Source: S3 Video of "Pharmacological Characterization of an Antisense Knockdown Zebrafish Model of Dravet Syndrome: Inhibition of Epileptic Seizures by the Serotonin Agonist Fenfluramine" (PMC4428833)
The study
The authors inject fertilized zebrafish eggs with a morpholino that blocks translation of scn1Lab, a sodium-channel gene related to human SCN1A, and examine larval behaviour, brain activity and responses to drugs. Control larvae receive a control morpholino.

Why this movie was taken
An earlier described scn1Lab mutant lacks an inflated swim bladder, so the authors needed a control for this defect alone. The movie shows one control larva, 5 days post fertilization, with scn1Lab not targeted. It was kept from reaching air from day 2 by a filled, glass-covered plate, so that its swim bladder stayed uninflated. It is alone in a round glass well (inner diameter 7 mm) of embryo medium at 28°C, seen through a stereomicroscope. Greyscale transmitted-light view, single panel, no fluorescent marker, no printed clock or scale bar. Stated recording: 20 s, one frame every 200 ms, 10 ms exposure.

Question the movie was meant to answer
How does a control larva without an inflated swim bladder hold its body and move, if at all, during the recording?

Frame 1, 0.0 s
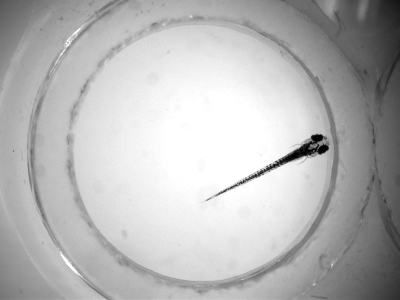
The larva is a 5-day-old zebrafish whose swimming circuit already works: reticulospinal neurons in the hindbrain recruit spinal circuits, which contract the left and right trunk muscle in alternation, while the vestibular system senses tilt and drives corrections by the trunk, fins and eyes. Zebrafish of this age normally swim in short bouts separated by rest. A gas-filled swim bladder, first inflated by gulping air at the surface, offsets their dense tissues and helps make an upright posture cheap to hold. This larva was denied that gulp but keeps its scn1Lab sodium channel, so the movie tests what lost buoyancy alone does to posture and movement.

At the start the larva holds itself upright, back toward the viewer: its two pigmented eyes lie on either side of the head, with the dorsal melanophores running along the midline between the flanks. The trunk and tail are straight, so neither side is bending the body at this instant, and the thin pectoral fins are held slightly out from the body. Its snout is close to the well wall. It is probably resting on the bottom, since it should be denser than water, but a view from above shows neither its depth nor, beneath the dark trunk pigment, the bladder itself. One frame cannot separate rest from a pause within a bout.

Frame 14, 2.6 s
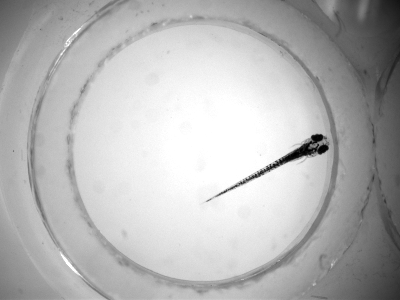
The larva stays in place but cannot keep a fixed posture: twice it leans slowly to one side and returns quickly as its pectoral fins move. By 0.4 s its dorsal and ventral melanophore stripes have separated, the pale belly shows beyond its right flank and the head pigment has moved toward the left eye, so its back is probably leaning to its left. Both fins stand out at 0.4 s, and by 0.6 s the larva is upright with its fins trailing. The lean then rebuilds over about a second, is wider at 1.6 s, and is mostly undone at 1.8 s, when both fins stand out again. By 2.6 s a slight new lean may be starting.

The slow lean is probably passive toppling of a body without bladder gas, while the return within about 200 ms suggests muscle. Fin motor neurons are probably active while the trunk makes no propulsive bend. In other larval zebrafish, the fins help only partly in recovering from roll (PMC10006170), and during slow swimming they mix water at the respiring skin rather than stabilize the body (PMC4097112); either role could apply here. They beat at about 30 Hz there, so frames 200 ms apart catch single phases of a stroke, and brief tail flicks could be missed.

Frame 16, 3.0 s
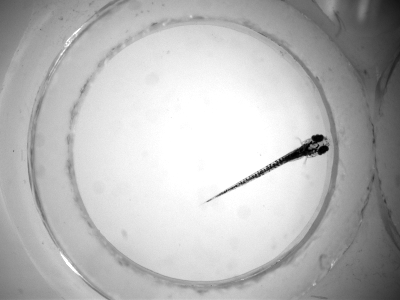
The larva now spreads both pectoral fins and begins to undo a small roll. It had been leaning gradually to its left until 2.8 s, with both fins trailing along the flanks. By 3.0 s both fins stand out, the left one angled toward the head, so the change took no more than 200 ms. The abductor muscles at both fin bases have probably contracted, driven by motor neurons of the caudal hindbrain and anterior spinal cord.

The melanophore stripes are already closer together than at 2.8 s and the head has shifted slightly toward the right, so the fin movement accompanies a third return toward upright, although the lean was smaller this time. The tail remains straight and the larva gains no visible propulsion. In slow swimming of other larval zebrafish, the fins start together and then beat in left-right alternation with body bending (PMC4097112). Fins spread beside a straight trunk fit a postural correction or stirring of water better, although one frame cannot show whether they moved in synchrony.

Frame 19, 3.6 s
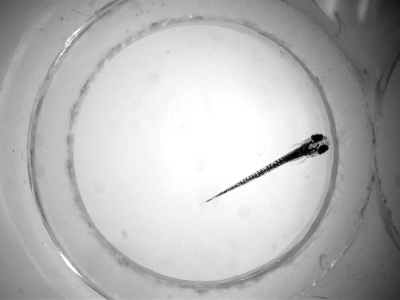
The larva ends its fin movement upright, then starts to lean again. Both pectoral fins, spread at 3.0 s, lie swept back along the flanks by 3.2 s and stay there at 3.4 and 3.6 s. The fins were also folded at 2.8 s, so this spread lasted less than 400 ms. Adductor muscles at the fin bases probably pulled them in, perhaps helped by elastic recoil and drag. Three successive folded poses suggest a brief, intermittent fin movement rather than continuous beating, although a fast beat between frames could be missed.

The melanophore stripes are most closely aligned at 3.2 s, completing the return that began with the fin spread. They then separate slightly by 3.6 s as the head drifts toward the larva's left. The new lean develops while the fins stay folded, so upright posture lasts only briefly without a fin stroke. That fits a body resting on a narrow underside, probably on the well bottom.

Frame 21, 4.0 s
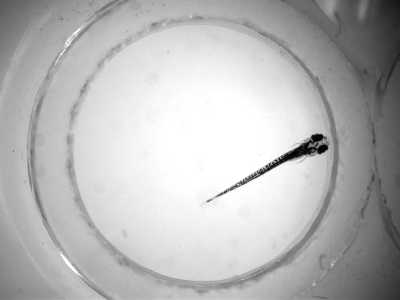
The larva slowly rolls about its long axis without swimming, now as far as at 1.6 s. From 3.6 to 4.0 s the dorsal melanophore stripe moves toward its left edge and the darker ventral stripe toward its right edge, opening a segmented pale strip between them, while the pale belly appears beyond the right flank. Its back is therefore probably leaning to its left and its right side is turning up. The head drifts slightly left but stays by the wall, and the straight body shows no propulsive bending.

Both pectoral fins stay swept back and no stroke is visible, so this is probably passive tipping: a narrow body without gas in its bladder is hard to balance upright on a hard floor. Slight fin or one-sided trunk muscle activity could also contribute. In other larval zebrafish, the utricle senses such tilt and vestibular circuits drive righting, but no correction is seen yet. Repetition of the same slow lean with folded fins strengthens the passive reading.

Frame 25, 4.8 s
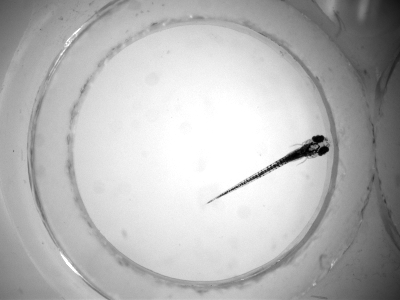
The larva rights itself, and its pectoral fins appear to do the work. It holds the tilt with both fins folded through 4.4 s, so the slow tipping had nearly stopped, probably because its body had settled against the bottom. At 4.6 s both fins stand out from the body while the trunk is still fully tilted. By 4.8 s the melanophore stripes line up again along the midline with pale flanks on both sides, and the fins are swept back.

The fins move before the body does, and the recovery takes at most about 200 ms, which points to an active correction rather than passive rocking. The head end swings slightly toward the larva's right as the left lean is undone, while the tail stays almost still, so no swim is seen, although a brief axial twitch could fall between frames. In suspended larvae with deflated bladders, most tilts went uncorrected although the body-bend reflex persisted (PMC10006170). Here the floor may give the fins something to work against. Utricular signals probably triggered the stroke, but a spontaneous fin beat that happened to right the body remains possible.

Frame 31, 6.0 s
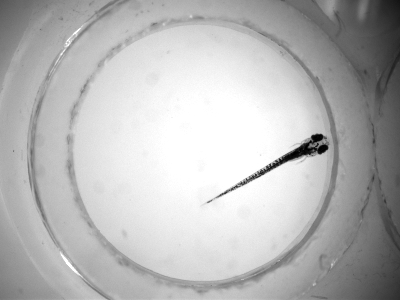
The larva begins to tip again once its fins stop working, so the righting at 4.8 s did not leave it stably balanced. It stays upright with both pectoral fins swept back for roughly half a second, then rolls slowly: the melanophore stripes start to separate around 5.6 s, and by 6.0 s the segmented pale strip has reopened between them, with its right side turning up as in the earlier tilts. The trunk remains straight, the head stays by the wall while drifting slightly left, and no fin stroke is seen.

A fifth slow lean, again toward the larva's left, strengthens the view that this is passive: the larva probably topples under gravity until the floor supports it or a correction comes. The repeated direction could reflect uneven contact with the floor or wall, or a slight left-right difference in muscle tone. Utricular hair cells should already be sensing this tilt, but no righting stroke has followed yet; before the 4.8 s righting it came only after a delay at the tilted posture.

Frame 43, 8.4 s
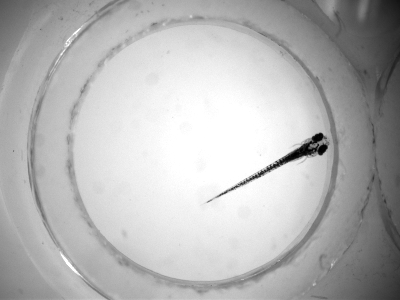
The larva rights itself abruptly, then leans and corrects once more without swimming. The tilt is still widening at 6.2 s, but by 6.4 s the melanophore stripes lie along the midline with pale flanks on both sides. Both fins look swept back in these frames, so either a fast stroke went unsampled or small trunk-muscle contractions helped. A slight left lean then builds until 7.6 s, when both fins stand out; at 7.8 s the right fin is still partly out and the body is upright again. Even a small lean is thus followed by a fin stroke and a reset, about 1.4 s after the last one. By 8.4 s another slight lean is starting.

Between 7.4 and 7.8 s both eyes also rotate toward the larva's left, by roughly 15 to 25 degrees, and stay there. This is probably a spontaneous conjugate saccade driven by hindbrain oculomotor circuits, since the head barely turns; stationary larval zebrafish make such large saccades (PMC7618497). It comes with the fin stroke, perhaps by chance. The larva remains beside the wall with a straight tail.

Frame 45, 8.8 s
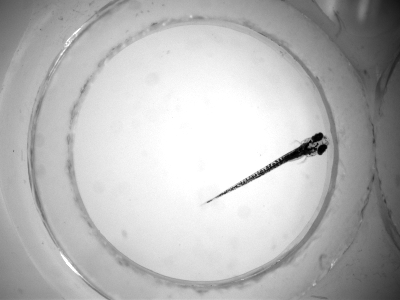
The larva tips again toward its left, and its pectoral fins begin to move while it is still tilted. The slight opening noted at 8.4 s proves to be a real roll: the melanophore stripes separate further at 8.6 s, and by 8.8 s the segmented pale strip between them is clear, with the right side turned up. The trunk stays straight and the head holds its place by the wall, so no swim drives this change. Repetition in the same direction favours passive toppling with a consistent bias, from uneven support or unequal muscle tone.

Both fins trail back through 8.6 s, but by 8.8 s the left one stands out from the body and the right one has also changed its curve. Fin motor neurons have therefore probably fired, perhaps through vestibular drive, as fin movement at a still-tilted posture also came just before the 4.8 s righting. The body has not yet rolled back, so a spontaneous fin beat remains possible.

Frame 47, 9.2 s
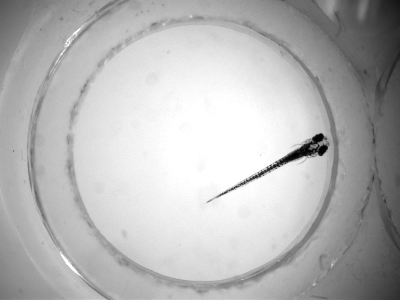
The larva rights itself, and again the recovery follows a fin movement. The roll present at 8.8 s is gone by 9.0 s, as the melanophore stripes draw back together and the head shifts slightly toward the larva's right. At 9.2 s they still lie along the midline with narrow pale flanks on both sides. Both pectoral fins trail back toward the tail, so the stroke that began at 8.8 s has ended. The trunk stays straight, and the head keeps its place by the wall.

This repeats the sequence at 4.6 to 4.8 s, with the fins out while the body is still tilted and the body upright one frame later. The movement at 8.8 s was therefore probably corrective rather than incidental, although the movie cannot show what triggered it. Vestibular drive to fin motor neurons is likely; an internal fin rhythm is another possibility, as the returns at 6.4, 7.8 and 9.0 s are spaced by 1.2 to 1.4 s. A brief axial contraction could still have helped unseen between frames. Without visible swimming, the larva seems to keep its posture by alternating slow toppling with intermittent correction.

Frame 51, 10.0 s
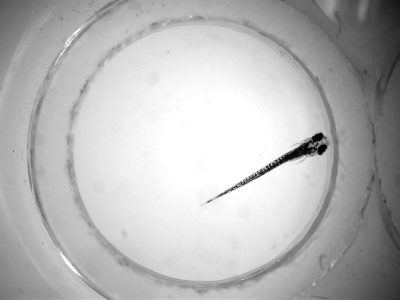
The larva topples once more toward its left, soon after its fin-associated righting. It stays close to upright through 9.4 s, then the melanophore stripes clearly separate at 9.6 to 9.8 s, and by 10.0 s the segmented pale strip between them is wide and the ventral stripe darkens the right edge. The trunk stays straight, the snout stays by the wall, and both pectoral fins keep nearly the same trailing pose, slightly off the flanks, so no new stroke is seen to start the roll.

The timing supports passive instability: after the returns at 4.8, 7.8 and 9.0 s, tipping resumes within about a second. A stroke therefore seems to reset posture only briefly, probably because the gasless body balances poorly on its narrow underside. Fins held still and partly out do not prevent the roll, so active strokes probably matter more than passive propping. Utricular righting has not visibly begun.

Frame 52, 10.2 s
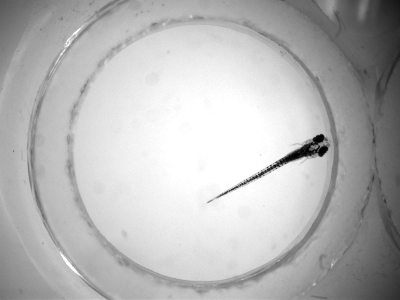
The larva rights itself again, and quickly: the wide tilt of 10.0 s is gone by 10.2 s, with the melanophore stripes back on the midline and pale flanks on both sides. Toppling built up over about 800 ms but recovery took no more than 200 ms, an asymmetry that again suggests slow gravitational tipping opposed by active muscle. Both pectoral fins now stand slightly farther from the flanks, the left one more clearly, so a fin stroke probably helped, although its power phase was not caught.

The head shifts slightly toward the larva's right as the left lean is undone, while the tail tip holds its position and the trunk stays straight, so the larva shows no swim. A small axial contraction could still have contributed.

This correction comes with little or no pause at full tilt, unlike the one at 4.8 s. Vestibular drive remains a likely trigger, but the delay varies, perhaps with tilt speed or the phase of spontaneous fin activity.

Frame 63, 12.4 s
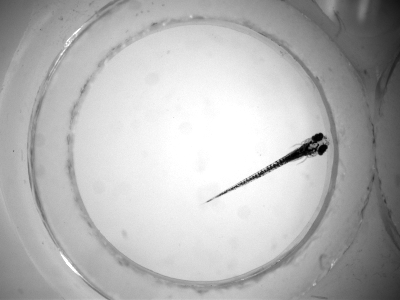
The larva keeps close to upright for about two seconds, with only a small lean in place of the wide tilts seen before. Its melanophore stripes stay near the midline through 11.2 s, while the head drifts slowly toward the larva's left, and separate slightly at 11.4 s. At 11.6 s the right pectoral fin stands away from the flank, the stripes realign and the head shifts back toward the right. The lean then starts again, and by 12.4 s it is slight but definite.

A fin movement therefore probably caught the body before it tipped far, about 1.4 s after the previous correction. Chance settling into better balance on the floor could explain why the body leaned so little beforehand, but the abrupt realignment with the fin movement favours muscle. Correction at such a small lean argues against a trigger that waits for a fixed large tilt; a fairly regular fin rhythm would fit as well. The trunk stays straight and the snout stays by the wall, with no swim bout visible.

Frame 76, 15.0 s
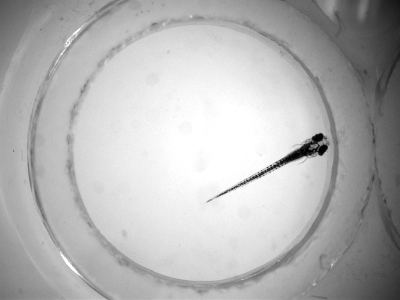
The larva topples widely twice and rights itself both times with fin movements. By 12.8 to 13.0 s the melanophore stripes have separated and the segmented pale strip is wide, with the larva's right side turned up again. At 13.0 s the left pectoral fin already stands out, blurred by its motion, while the body is still tilted; by 13.2 s the stripes are mostly back along the midline and the right fin is still off the flank. The lean then rebuilds faster than before and is clear by 14.0 s. At 14.2 s both fins stand out, the left one most clearly, and the body is upright again; by 14.6 s they trail back.

In both cycles fin motor neurons have probably fired in response to a lean, or on a rhythm that happens to undo it: the two returns are only 1.0 s apart. The fin movement at 14.2 s thus follows an obvious tilt and supports a role in posture, although stirring water past the skin could be a further effect of the same strokes. From 14.6 to 15.0 s the larva stays close to upright. The straight trunk and steady tail still show no swim bout.

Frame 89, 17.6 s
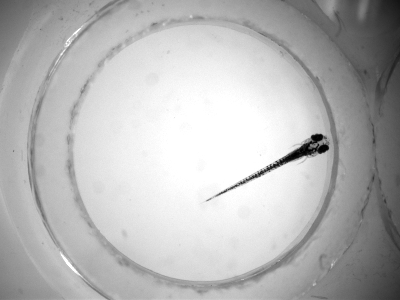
The larva turns both eyes together toward its right while its body stays in place, probably a spontaneous conjugate saccade. At 15.0 and 15.4 s the eyes point to its left. By 15.6 s both have rotated right, by roughly 25 degrees, and they hold this direction through 17.6 s. This fits a burst in hindbrain saccade circuits driving the abducens and, through internuclear neurons, oculomotor pathways, followed by tonic eye-position holding. The direction is opposite to that of the eye movement at 7.6 s, and other larval zebrafish alternate gaze left and right spontaneously, with a period near 20 s (PMC5608914). The head turns far less than the eyes, so a compensatory reflex is unlikely.

Both pectoral fins also stand out at 15.6 s, as a slight lean present at 15.4 s is undone, and the left fin spreads at 17.0 s, with a still smaller correction by 17.2 s. The larva thus stays near upright for over two seconds with fin strokes still coming about 1.4 to 1.6 s apart, rather than by passive balance alone. A new lean begins around 17.6 s. The saccade, like the earlier one, coincides with a fin stroke; two cases cannot show a link. It makes no visible swim.

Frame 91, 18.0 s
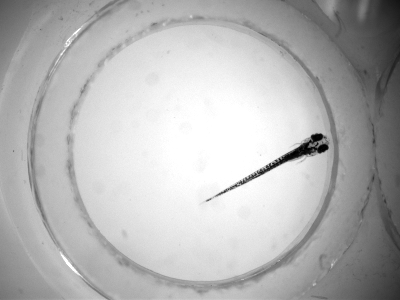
The larva topples widely again toward its left, ending more than three seconds of only slight leaning. The melanophore stripes along its trunk clearly separate by 17.8 s, and by 18.0 s a segmented pale strip lies open between them, with the ventral stripe darkening the right edge and the right side turning up. Both pectoral fins keep almost the same trailing pose, the trunk stays straight and the snout stays by the wall, so neither a fin stroke nor a swim visibly starts the roll.

The quiet spell therefore did not mean that the larva had found a lasting balance; it was probably near an unstable posture that a small disturbance or fading muscle tone could upset between strokes. The eyes had already turned right about two seconds earlier and hold that direction, so the saccade is an unlikely trigger. Utricular hair cells should be sensing the tilt, but no righting has followed yet.

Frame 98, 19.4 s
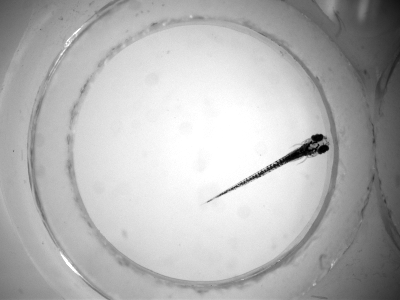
The larva rights itself again with a pectoral fin movement and no swim. Its left lean keeps deepening, ever more slowly, until 18.6 s with its fins trailing, reaching the widest tilt so far, so the roll was levelling off, probably against the floor. By 18.8 s the right fin stands out almost at right angles to the body, the left one is blurred by motion, and the melanophore stripes are mostly back along the midline. The fins trail again and the body is upright by 19.0 s; by 19.4 s a slight lean may be returning. The abductor muscles at the fin bases have probably fired, on vestibular drive or an internal rhythm, although the order of stroke and roll is not resolved here, and a brief trunk contraction could have helped.

The slow approach to full tilt resembles that before the 4.8 s righting and contrasts with the fast return at 10.2 s, so correction is probably not locked to a fixed tilt. With scn1Lab not targeted, this larva still recovers its posture repeatedly without an inflated bladder, but shows no visible swim bout so far.

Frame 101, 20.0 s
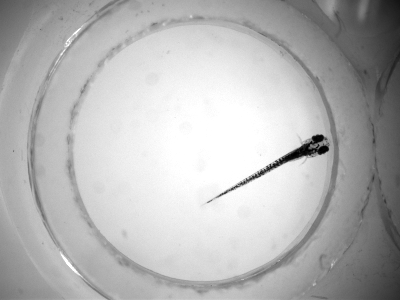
The larva leans once more toward its left, and seems to catch the roll early with its pectoral fins. The melanophore stripes separate further by 19.6 s, and a segmented pale strip opens between them by 19.8 s while both fins still trail. At 20.0 s the left fin stands out, angled slightly toward the head, the right one is also farther from the body, the head has shifted back toward the right, and the roll is partly undone. Fin abductor muscles have probably fired, without the long wait at full tilt seen last time. Vestibular drive could explain this, but the return again comes a little over a second after the previous one, so a spontaneous fin rhythm remains possible.

The trunk stays straight and the snout by the wall, so the recording ends with no visible swim bout. With scn1Lab not targeted, this larva without an inflated bladder repeatedly loses and regains an upright posture, probably on the well bottom. Twenty seconds of one larva cannot show whether it swims less than larvae with inflated bladders.

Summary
The larva balances a body without gas support, apparently on the well bottom, by alternating slow leaning with quick corrections. It keeps its snout by the wall and its trunk nearly straight throughout, with no visible swim bout. About fifteen times in 20 s its back leans gradually toward its left, separating the dorsal and ventral melanophore stripes, and returns within one or two frames, at 0.6, 1.8, 3.0, 4.8, 6.4, 7.8, 9.0, 10.2, 11.6, 13.2, 14.2, 15.6, 17.2, 18.8 and 20.0 s (the last only partly). Ten leans are wide; those before 3.0, 7.8, 11.6, 15.6 and 17.2 s are smaller. At least one pectoral fin is spread in the frame of the return or just before it in thirteen cases; at 6.4 and 10.2 s no clear spread was caught. Leaning is probably passive. Fin strokes, perhaps with small trunk contractions, probably right the body, on utricular drive or an internal rhythm. Conjugate eye movements near 7.6 and 15.6 s show that its oculomotor system is active too.

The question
The movie answers it clearly for this larva at this sampling rate. It holds its back mostly toward the viewer (0.0, 9.2, 15.0 s) but repeatedly rolls to its left about its long axis (1.6, 4.4, 6.2, 10.0, 13.0, 18.6 s) and recovers (1.8, 4.8, 6.4, 10.2, 13.2, 18.8 s). It moves its pectoral fins (3.0, 4.6, 14.2, 20.0 s) and eyes, yet remains in place without a visible swim. The wider question is answered only partly. A companion recording shows a 5-day control larva that changed position and heading within its recording, but single larvae give no swim rate, and tail flicks shorter than 200 ms that left the body in place could be missed. Depth, floor contact and the bladder itself are not visible.

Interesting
First, every lean goes the same way: the belly appears beyond the right flank and the head pigment shifts toward the left eye. Uneven support, asymmetric muscle tone or unequal utricular input could bias it. I am sure of the repetition, fairly sure of the direction, less of the cause. Side-view filming of many larvae, repeated after turning them or moving them off the wall, would separate these.

Second, fin spreads accompany nearly all returns, and in several (0.4, 4.6, 8.8, 13.0 s) the fins are out while the body is still fully tilted. In other larval zebrafish, roll is corrected mainly by a slight body bend that works through the gas-filled bladder; fins help only partly, and most tilts go uncorrected after the bladder is deflated (PMC10006170). On the floor, fins may take over. But larval fins also stir water at the respiring skin, and low oxygen increases fin-only bouts (PMC4097112), so righting could be a by-product. High-speed imaging, with fin or otolith removal and controlled oxygen, would test it.

Third, the returns are fairly regular, 1.0 to 1.8 s apart (mean 1.4 s), whereas the lean reached beforehand varies from barely visible to wide. That suits a fin rhythm at least as well as a fixed tilt threshold. This is tentative with fifteen events in one larva; controlled tilting with motor-neuron calcium imaging could distinguish them.

